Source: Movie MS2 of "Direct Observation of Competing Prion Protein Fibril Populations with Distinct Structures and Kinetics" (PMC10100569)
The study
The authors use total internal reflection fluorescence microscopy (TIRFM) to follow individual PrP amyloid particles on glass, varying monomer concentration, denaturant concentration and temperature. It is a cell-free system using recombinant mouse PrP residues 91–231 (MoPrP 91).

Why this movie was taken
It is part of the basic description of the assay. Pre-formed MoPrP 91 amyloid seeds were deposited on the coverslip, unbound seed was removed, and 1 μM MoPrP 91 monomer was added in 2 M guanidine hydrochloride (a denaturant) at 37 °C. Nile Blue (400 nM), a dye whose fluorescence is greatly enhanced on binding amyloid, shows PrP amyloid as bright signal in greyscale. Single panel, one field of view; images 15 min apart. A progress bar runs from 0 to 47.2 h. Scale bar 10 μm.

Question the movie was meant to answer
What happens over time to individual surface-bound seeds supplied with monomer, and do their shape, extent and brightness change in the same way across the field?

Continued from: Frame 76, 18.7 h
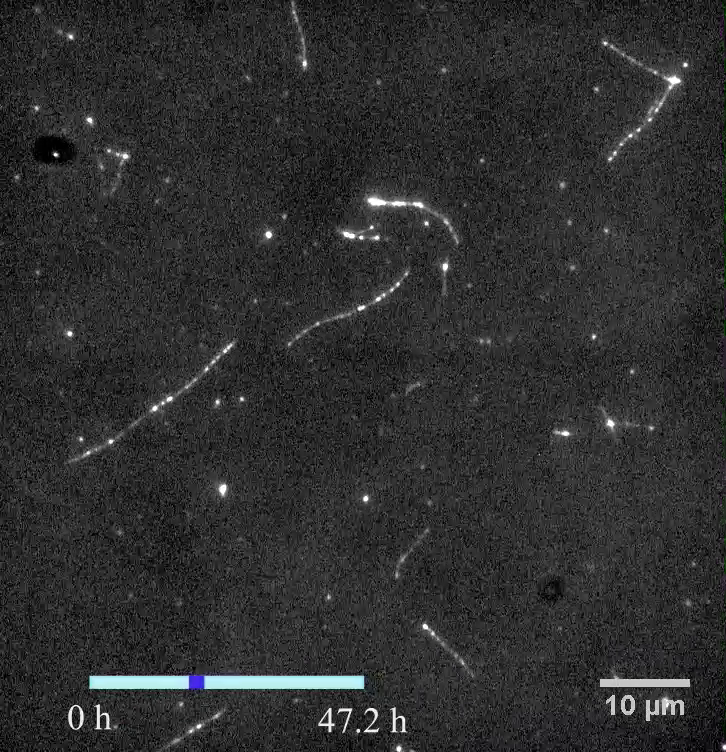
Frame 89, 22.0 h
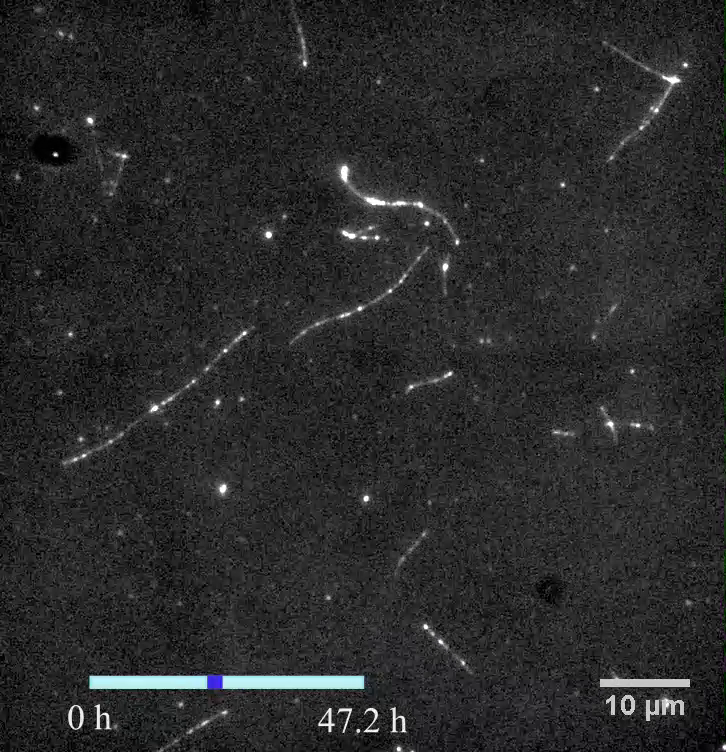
Templated elongation runs at a fairly steady pace at two tips, while other length seems to be added out of view and revealed suddenly. The beaded fibril's upper end gains about 3 µm and the left fibril's upper end about 2.5 µm before slowing after 21.2 h, so these tips average roughly 1 µm/h while active. The beaded fibril's lower end, the lowest central fibril and several compact seeds do not advance.

The arched bundle instead gains a curved stretch of about 4 µm, ending in a bright tip, in a single image at 21.5 h, while its old head stays in place. This is far too fast for the rates nearby, so an already-grown portion probably settled into the evanescent field, though another fibril could have attached end to end.

The short central fibril lengthens from about 2 to 5 µm. Some 2 µm appear in one image at 19.7 h, then the tip advances gradually until about 20.7 h and stalls, so settling and growth probably both contribute. At right, a fibril several micrometres long appears between images at 20.5 h, in line with a compact particle present since the start. It may have grown from that seed off the glass and settled, or landed beside it preformed.

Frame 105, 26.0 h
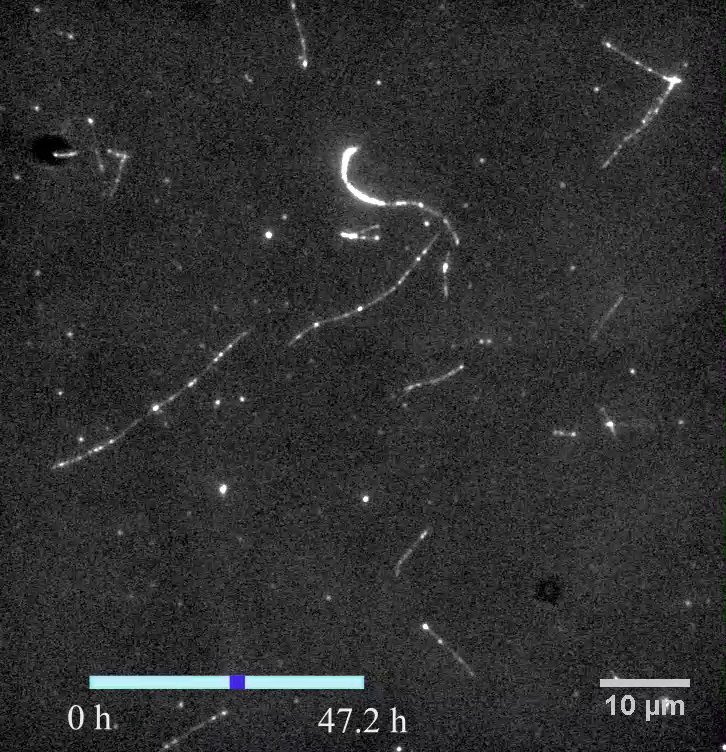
Templated elongation still recruits dormant seeds after almost a day. The seed inside the dark patch at upper left, a single spot until about 23 h, extends to one side into a rod roughly 2.5 µm long, with gradual lengthening that favours growth over landing. Its speed, near 1 µm/h, matches long-active tips, so monomer has not run out and the long wait was probably the seed's own barrier to starting.

On the left fibril, activity switches again: the upper tip stops by about 22.7 h and dims, and the lower one, still for many hours, adds about 1.5 µm after 24.5 h. The beaded fibril's upper end gains about 2 µm, nearly reaching the bundle's tail by 24 h, then stops, and the short central fibril adds over 1 µm at one end.

The bundle's head advances 2–3 µm gradually, curving as it goes, which fits growth better than its earlier jumps did. The dimmer stretch behind it then brightens severalfold after 25.5 h. Because the whole stretch changes together, settling onto the glass or another bundle attaching alongside is likelier than tip growth.

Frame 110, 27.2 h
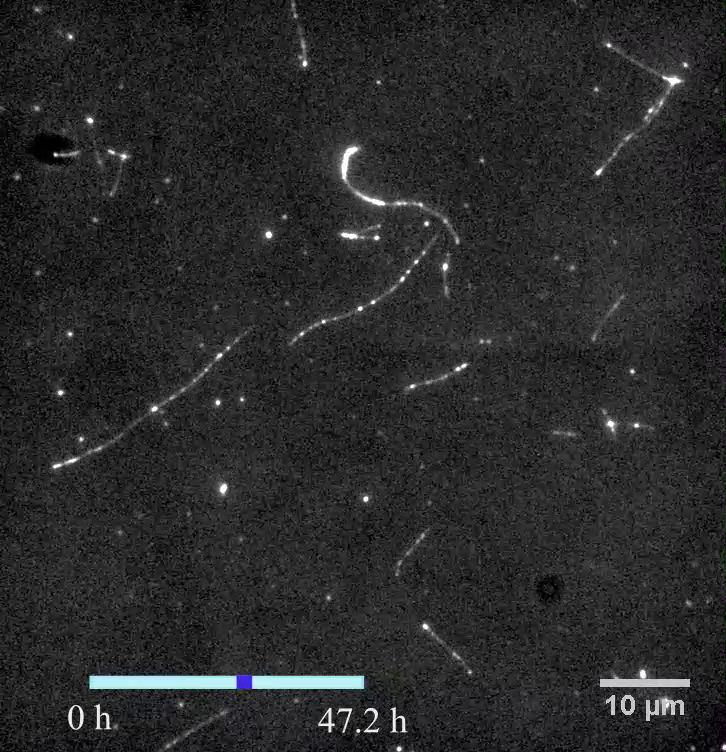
Templated elongation continues at only a few tips, while most of the visible change is in Nile Blue signal. The upper-right cluster's lower arm, still since about 16 h, advances over 1 µm gradually, behind a tip that brightens by the end. The left fibril does not lengthen at either end, and neither does the beaded fibril, though its beads rearrange along its length. A block lasting many hours can thus lift at one tip while others stay closed.

The arched bundle keeps its outline but loses much of its glow, mainly after 26.5 h, and its middle stretch becomes thin and dim again. This reversal weakens my suggestion that a second bundle attached alongside. Changing contact with the glass or dye binding explains it better, though loosely held amyloid could have detached.

Beside the right seed, a segment about 2 µm long reappears within 15 minutes along the course of the arm that had faded, and its signal then fluctuates from image to image as the segment on the seed's other side fades. This is most likely existing amyloid changing contact with the glass or dye binding, not new growth or landing. A bright compact particle landing near the lower right shows that surface exchange continues too.

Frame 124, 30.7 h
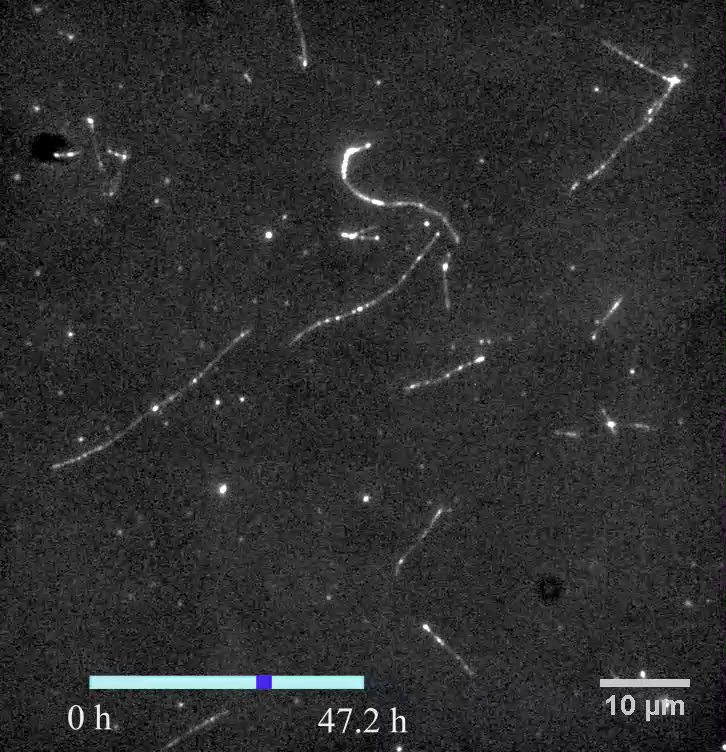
Templated elongation shifts to other fibrils: the longest ones rest while shorter or branched ones grow, again pointing to control at each tip rather than shared monomer depletion. The clearest restart is the steep fibril below centre. Its upper end, the end that grew during the first 5 h, had been still for about 22 h; from about 27.7 h it advances roughly 3 µm in small steps, so even a day-long block can lift. The upper-right cluster's lower arm adds about 3.5 µm by 30 h, at nearly 2 µm/h at its fastest, among the quickest gradual advances so far. The short central fibril gains nearly 2 µm at one end in two bursts separated by a near-pause from 28.5 to 30.2 h, and the tailed seed's lower arm creeps about 1 µm, so active tips still differ in speed. Neither the left nor the beaded fibril lengthens at either end.

The bundle's head reaches just over 1 µm further in a single image at 28.0 h, then stays put, which suits settling better than growth. Its dim middle stretch brightens again from about 28.7 to 30.2 h and fades, a repeat of the earlier cycle that favours changing contact or dye binding over attached amyloid. Beads meanwhile rearrange along fibrils that are not growing.

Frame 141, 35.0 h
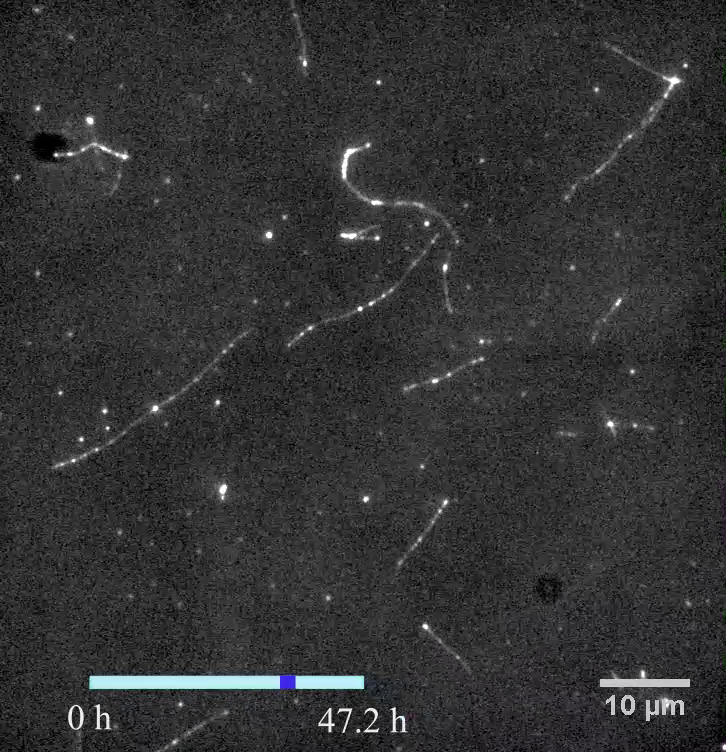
Templated elongation is now confined to a few tips, and the two longest fibrils still rest. The rod that woke late beside the dark patch, nearly still since about 26 h, restarts after 31 h, advances roughly 2 µm and, by about 33.5 h, meets the neighbouring upper-left assembly, forming one bent, bright line. Tip growth probably closed the gap, but the neighbour's near part brightens too, and contact in this image cannot show that the two have fused. The neighbour's own upper arm fades meanwhile, perhaps by lifting off the glass or losing dye.

The upper-right cluster's lower arm adds a little over half a micrometre by 32 h, then pauses again. The steep fibril's upper end gains about 1 µm by 31.7 h and pauses as well. The tailed seed's lower arm creeps just over half a micrometre. A bright seed below the left fibril, compact until now, develops a short tail from about 33.5 h: possibly another very late start, or a fragment landing beside it.

The bundle's middle and tail dim without losing their overall course. A compact particle above the left fibril's lower neighbours vanishes at 31.0 h and others land near that fibril, so attachment to the glass still turns over.

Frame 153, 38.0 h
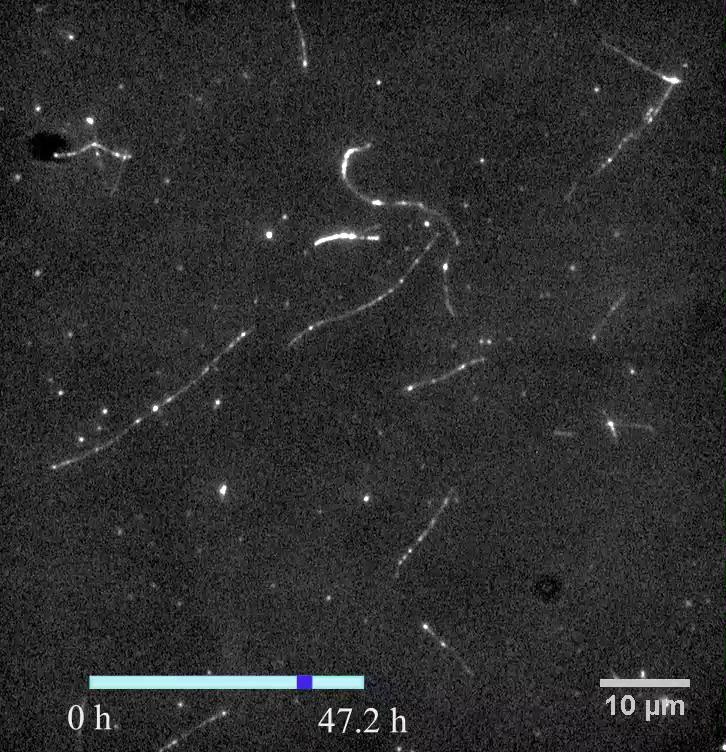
Templated elongation is silent at the long fibrils, and the largest change is too fast for it. The forked seed's thick end reaches about 3 µm further as a bright, curved rod between two images at 37.2–37.5 h, then persists. Active tips here have sustained about 2 µm/h at best, so probably an already-grown stretch settled into the evanescent field, or a preformed bundle landed against the seed. The bright arm that appeared briefly at this seed at 17.5 h makes loosely held amyloid here plausible.

Gradual growth is modest. The steep fibril below centre, paused since about 32 h, resumes after 36.7 h and adds about 1 µm at its upper end, the same end that advanced in the first 5 h and again at 28–32 h. Its lower end, where it first appeared, has not moved throughout, so this fibril grows in one direction only, in bursts separated by long waits. Near the lower-left edge, a thin fibril that entered the field at about 35 h also extends further in.

The left and beaded fibrils gain no clear length while their beads rearrange, and the far part of the upper-right cluster's lower arm dims without retracting, so Nile Blue signal still varies independently of length.

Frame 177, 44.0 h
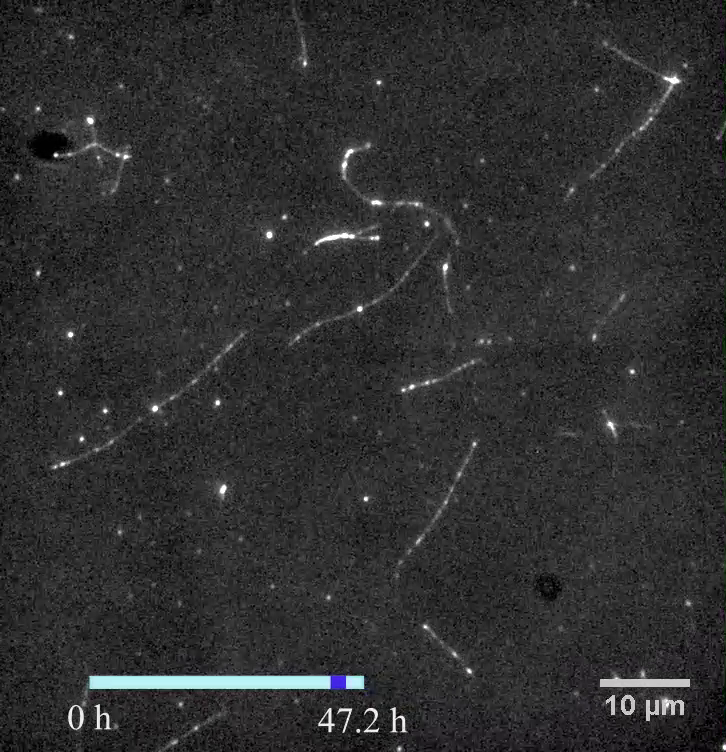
Templated elongation is now concentrated in one fibril: the steep one below centre adds about 6 µm at its upper end, while its lower end does not move. The tip advances in small steps through nearly the whole interval, averaging about 1 µm/h. This is the third growth phase of the same end, after the first 5 h and 28–32 h, and its pace resembles that of early tips. A tip that was blocked for about 22 h and then paused again can therefore recover fully, so enough monomer and templating capacity remain at 44 h. What has fallen is the number of tips still working, not the speed of the one that works.

The left and beaded fibrils still do not lengthen, so their tips are probably blocked locally. The brightest bead on the beaded fibril marks the place of the original seed, from which both arms grew, and it has stayed bright almost throughout. The bundle's arc dims into beads without shortening, while one upper-left arm brightens along an existing course, so Nile Blue signal still varies independently of growth.

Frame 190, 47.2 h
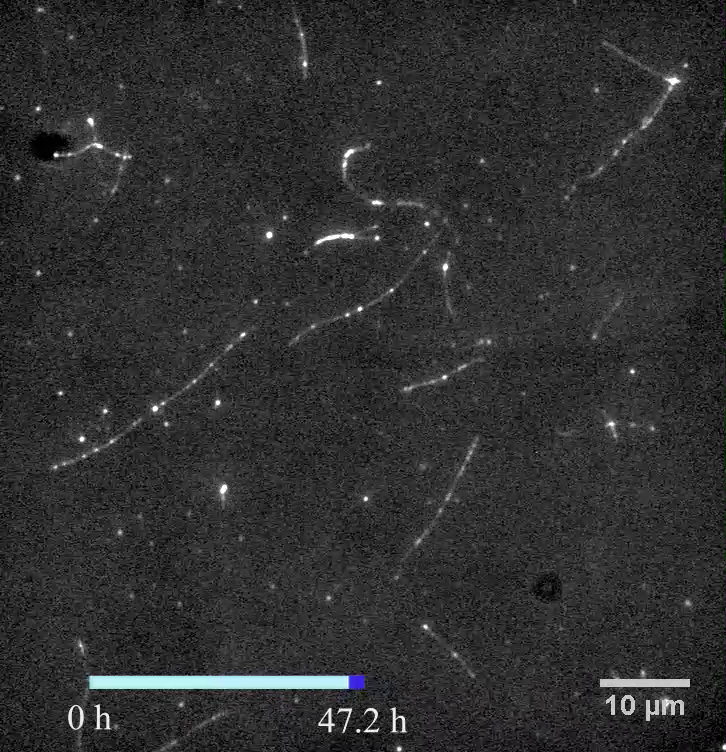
Templated elongation has almost stopped at the tips followed so far. The steep fibril that dominated the last interval gains at most about half a micrometre at its upper end and then rests, so its fast run was another burst. The tailed seed's lower arm, the lowest central fibril and the left and beaded fibrils do not lengthen. The main exception is a thin fibril at lower left: faint beads appear several micrometres beyond its earlier tip around 45 h, then the new tip creeps on by about 1 µm and brightens by the end. The first step is fast enough to suggest settling, the slow advance fits growth, and part of the fibril's course is hidden. Some amyloid can therefore probably still add monomer at 47 h, although a modest fall in supply cannot be excluded now that so few tips are moving.

The bundle's arc breaks into bright and dim stretches along the same course, beads multiply on the beaded fibril, and a compact left seed dims again, as it has several times before. Local dye binding or surface contact probably still varies. Overall, seeds differ in delay, active end, shape and brightness, and several never visibly elongate.

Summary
PrP amyloid seeds act as templates: monomer, probably partly destabilised by guanidine, refolds onto exposed tips and lengthens the fibril. In bulk, guanidine and heat likewise speed mouse PrP elongation by unfolding the monomer (PMC3991587). Nile Blue reports only amyloid close to the glass. At 0 h nearly all seeds are compact spots. During the first half hour, particles mostly land and leave. By 1.2 h several seeds elongate, and by 4.2 h others have joined after different delays. Until about 26 h the longest fibrils grow in bursts, from one or both ends, at roughly 1 µm/h and briefly up to 2 µm/h between pauses. The left fibril reaches roughly 27 µm and then rests. One dormant seed at upper left starts only after about 23 h. The steep fibril grows at one end only, in three phases (to 5 h, 28–32 h and 37–44 h) separated by waits of about 22 and 5 h. Fewer and fewer tips move: of a dozen followed, five to eight are active in most three-hour windows of the first 15 h, but about one after 33 h, and that one keeps close to its early speed. Some bright assemblies instead gain one to four micrometres in a single image, more likely by settling or landing than by tip growth.

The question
Surface-bound seeds elongate into fibrils, but not in the same way. By 16.2 h the field holds long, thin, beaded fibrils, a branched cluster, a bright, thick, curved bundle and seeds that are still compact. Starting time, active end, final length and brightness all differ, and brightness often changes without length. The movie answers clearly that change is heterogeneous; 0.0, 4.2, 16.2, 27.2 and 47.2 h show it best. It answers only partly how each change occurs, because growth, landing and settling can look alike and amyloid outside the evanescent field is missed. It cannot show whether different shapes reflect different molecular folds.

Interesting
1. Tips pause and restart separately, even at opposite ends of one fibril (left fibril, 4–26 h). Some blocks lift after a day (steep fibril, 27.7 h), others never do here (beaded fibril's lower end, stopped from about 8 h). Misfolded monomer or glass contact may block them. Overall growth falls mainly because tips drop out. I am confident of the pauses and the drop-out, not the cause. Pause statistics across monomer and guanidine concentrations, and on passivated glass, would test this.

2. Beads rearrange and fibrils dim without shortening, sometimes reversibly; the bundle's middle stretch brightens severalfold at 26 h, dims, and brightens again at 28.7–30.2 h. Dye binding or distance from the glass may fluctuate. I am fairly confident that signal and length are uncoupled. Covalently labelled monomer imaged alongside Nile Blue, with varied penetration depth, could separate these explanations.

3. The bundle (from 3.0 h) and the forked seed (37.2–37.5 h) gain bright stretches too fast for the tip growth seen here, although the bundle's head also advances gradually at 22–25 h. In the companion movie MS1, under the same conditions, a cluster gains a similar thick, bright arm suddenly near 10 h, which then lengthens gradually and dims behind its front, so this behaviour recurs. Loosely held amyloid may settle, or preformed bundles may land; these assemblies could also be a distinct structural type. I favour settling, with moderate confidence for the bundle and less for the forked seed; a distinct type is a guess. Faster imaging with combined epifluorescence would distinguish settling from landing, and correlative AFM or electron microscopy could compare structures.

